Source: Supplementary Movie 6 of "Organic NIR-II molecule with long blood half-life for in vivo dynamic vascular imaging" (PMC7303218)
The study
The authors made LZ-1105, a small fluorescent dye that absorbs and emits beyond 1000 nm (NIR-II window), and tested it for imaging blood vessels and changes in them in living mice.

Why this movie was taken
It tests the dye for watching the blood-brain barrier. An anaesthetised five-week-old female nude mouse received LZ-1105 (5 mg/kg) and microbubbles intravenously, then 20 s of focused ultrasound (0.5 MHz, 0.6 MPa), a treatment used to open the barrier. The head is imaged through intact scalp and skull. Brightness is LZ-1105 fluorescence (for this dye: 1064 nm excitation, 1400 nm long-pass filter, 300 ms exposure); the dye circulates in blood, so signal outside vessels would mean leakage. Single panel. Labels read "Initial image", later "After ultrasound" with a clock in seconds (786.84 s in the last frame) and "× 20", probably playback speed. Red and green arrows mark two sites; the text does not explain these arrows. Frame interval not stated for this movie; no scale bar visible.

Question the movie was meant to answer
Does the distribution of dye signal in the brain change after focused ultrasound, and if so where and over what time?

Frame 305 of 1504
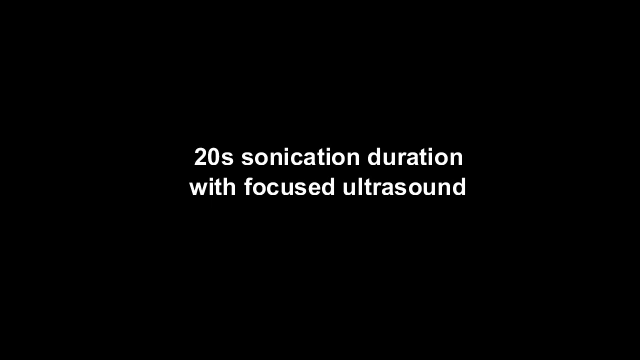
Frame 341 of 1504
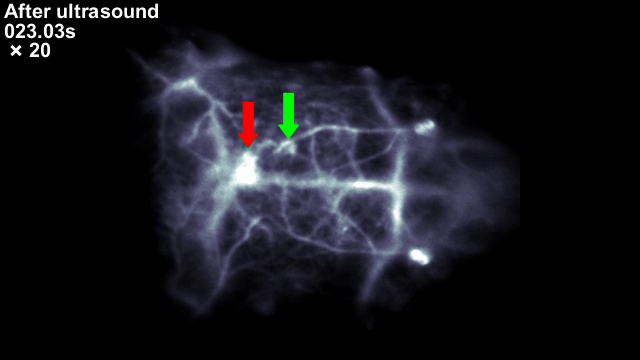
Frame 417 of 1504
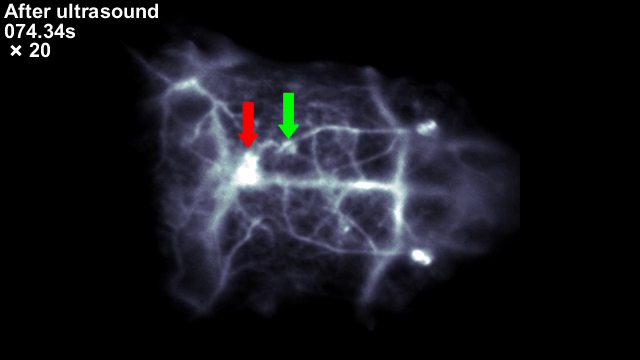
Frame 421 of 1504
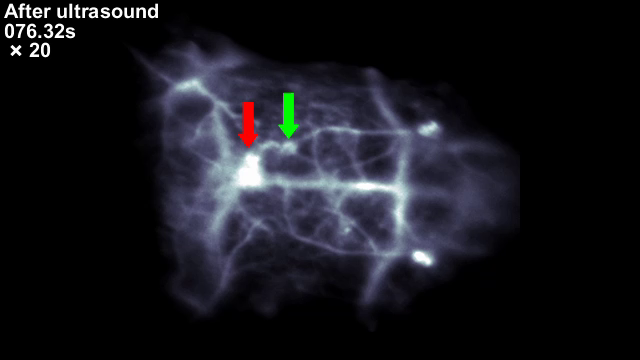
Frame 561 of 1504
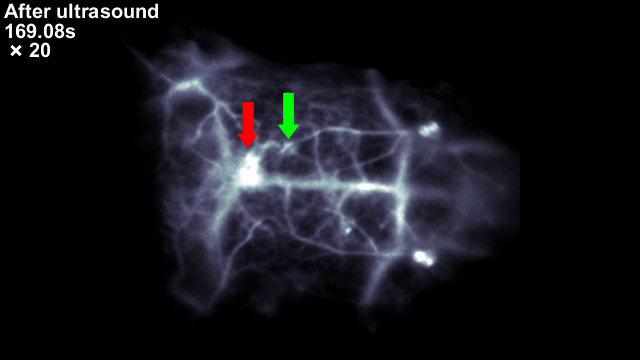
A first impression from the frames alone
The dye patch is brighter than the blood that should feed it, and is already that bright when imaging resumes. Seen: the patch is at display saturation in the first post-treatment images, while the adjoining sinus is clearly below it. No such patch is present before treatment. Established: dye leaking passively from plasma cannot exceed its plasma concentration, and it fills only the extracellular fraction of brain tissue. Ordinary loosening of capillary junctions would therefore be expected to give a dimmer, slowly rising haze. Inference: the patch needs a shallow or thick blood pool (subdural, dural or subgaleal bleed), a swollen vein, or dye made brighter by binding protein or clot. This bears directly on whether the movie shows barrier opening or vessel rupture. Depth matters most, because a shallower source would look brighter through less scalp and bone.

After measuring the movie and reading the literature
Brain dye patch outshines adjoining vein after ultrasound
In one mouse, a new patch beside a large vein at the back of the brain glows brighter than the vein next to it after ultrasound, which fits leaked blood better than a faint seep of dye, but brightness cannot prove this because veins further forward reach the top of the display scale without any injury.

What cannot be tested comes first. Telling bleeding from barrier opening needs red-cell or fibrin staining, depth-resolved imaging or unclipped raw data. None is in the movie or the supplements examined; the depth figure cited for this experiment is a caliper measurement. There is one treated mouse and no sham movie.

What is seen is solid but narrower than claimed. In 400 of 400 post-treatment frames the patch is brighter than the adjacent midline and transverse sinuses, and clipped while they are not. The excess is modest: about 1.3 to 1.5 by upper percentiles, at least 1.2 peak to peak. With the pre-treatment image registered, the same place is ordinary sinus confluence with no clipped pixels. It was, however, already 1.15 to 1.19 times its neighbours.

Three measurements go against the reader. Sinus blood further forward clips in 399 of 400 frames, and before ultrasound too, so the patch cannot be ranked above all the blood that might feed it. The confluence is also a bright point in an untreated mouse. Second, the movie does not show the first moments: its '1.32 s' frame resembles the paper's 2-min panel, and the green site fades where the paper plots a rise. I infer a clock offset of about two minutes. Fig. 5b,d independently show the large patch maximal at 0 min. Third, relative to the anterior junction the patch brightens through the movie, opposite to Fig. 5d, perhaps because early values are clipped.

The cause is untested. I favour a focal escape of blood or protein-rich plasma (about 50%). The patch is compact, new and without slow filling in Fig. 5d. The dye brightens with fibrinogen and scarcely with albumin, so free dye seeping through loosened capillaries should be dim; that step is inference. The stated settings give a mechanical index of 0.85, above the 0.6 where red-cell escape was consistent in rats, though other work found only mild or minor bleeding at nearby pressures. The figure labels read 'blood leakage'. Non-haemorrhagic leakage made bright by depth, and an engorged confluence, together remain nearly as likely (38%).

The paper reports and plots the patch as barrier opening. I found no comparison with adjoining blood and no test for bleeding in the passages searched. The nearest known work, PMC5024096, already ties bleeding to barrier opening at high index. What remains is a caution about one published example.

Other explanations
1. Barrier opening without haemorrhage, made bright by shallow position or by summing dye through thick tissue: about 20%. FOR: blood in one sinus system varies more than twofold in display brightness before treatment (posterior midline mean 0.39, anterior clipped); the confluence is a bright point in an untreated mouse (Fig. 2b) and was brighter than its neighbours here before ultrasound. AGAINST: geometry does not create a new patch; free dye should be dim; no slow filling in Fig. 5d.
2. Engorged or dilated vein or sinus pouch, no leak: about 18%. FOR: the registered pre-treatment image puts the patch over the confluence itself, it does not visibly spread, it fades, and the green site looks branched. AGAINST: compact triangular outline wider than the sinus; about 2 h to fade.
3. Dye brightened above blood level by fibrin or clot: about 5%. FOR: fibrinogen turn-on. AGAINST: blood and fibrinogen solution are similarly bright in Fig. 2g; the carotid thrombus site is dark before lysis, but that clot formed before imaging, so a weak test.
4. Display or repositioning artefact: about 7%. FOR: image normalisation, changed head pose, clock mismatch, patch/junction trend opposite to Fig. 5d, early global dimming. AGAINST: a global gain change cannot lift one patch relative to both neighbours, and the patch is in the figure.

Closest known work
Nearest for mechanism: PMC5024096 (opened, passages): rats, ultrasound plus SonoVue at 0.4 and 1 MHz; above mechanical index 0.6 red-cell extravasation consistently accompanies barrier opening. Same: treatment class and index range. Differs: rat, MRI, Evans blue, histology, no optical comparison with blood.
PMC7303218 (source, opened): same patch and decay, read as barrier opening.
PMC4008627 (opened, passages): inertial cavitation and graded haemorrhage by pressure; rat. PMC12486155 (opened, passages): minor red-cell extravasation at 450 kPa, none at 150-350 kPa. PMC12021043 (opened, passages): NIR-II imaging of slow leakage near the sagittal sinus in venous thrombosis; different cause and tracer.
Left as new: only the reading that this one published optical example may be partly a bleed.

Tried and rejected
Recovering true peak brightness: early-clipped core averages 0.88 late and its unclipped ring falls 1.23-fold, but the transverse sinus falls 1.18-fold too, so only lower limits. Ranking patch against anterior sinus: both clipped, undecidable. Onset timing from the movie: clock appears offset. Reproducing Fig. 5d from the movie: patch/junction trend goes the other way. By-eye pre-treatment box (mean 0.29): replaced by the registered box (0.42). Movie 5 as a test of clot brightening: clot preceded imaging. Fading as proof of leak over vein: either can fade.

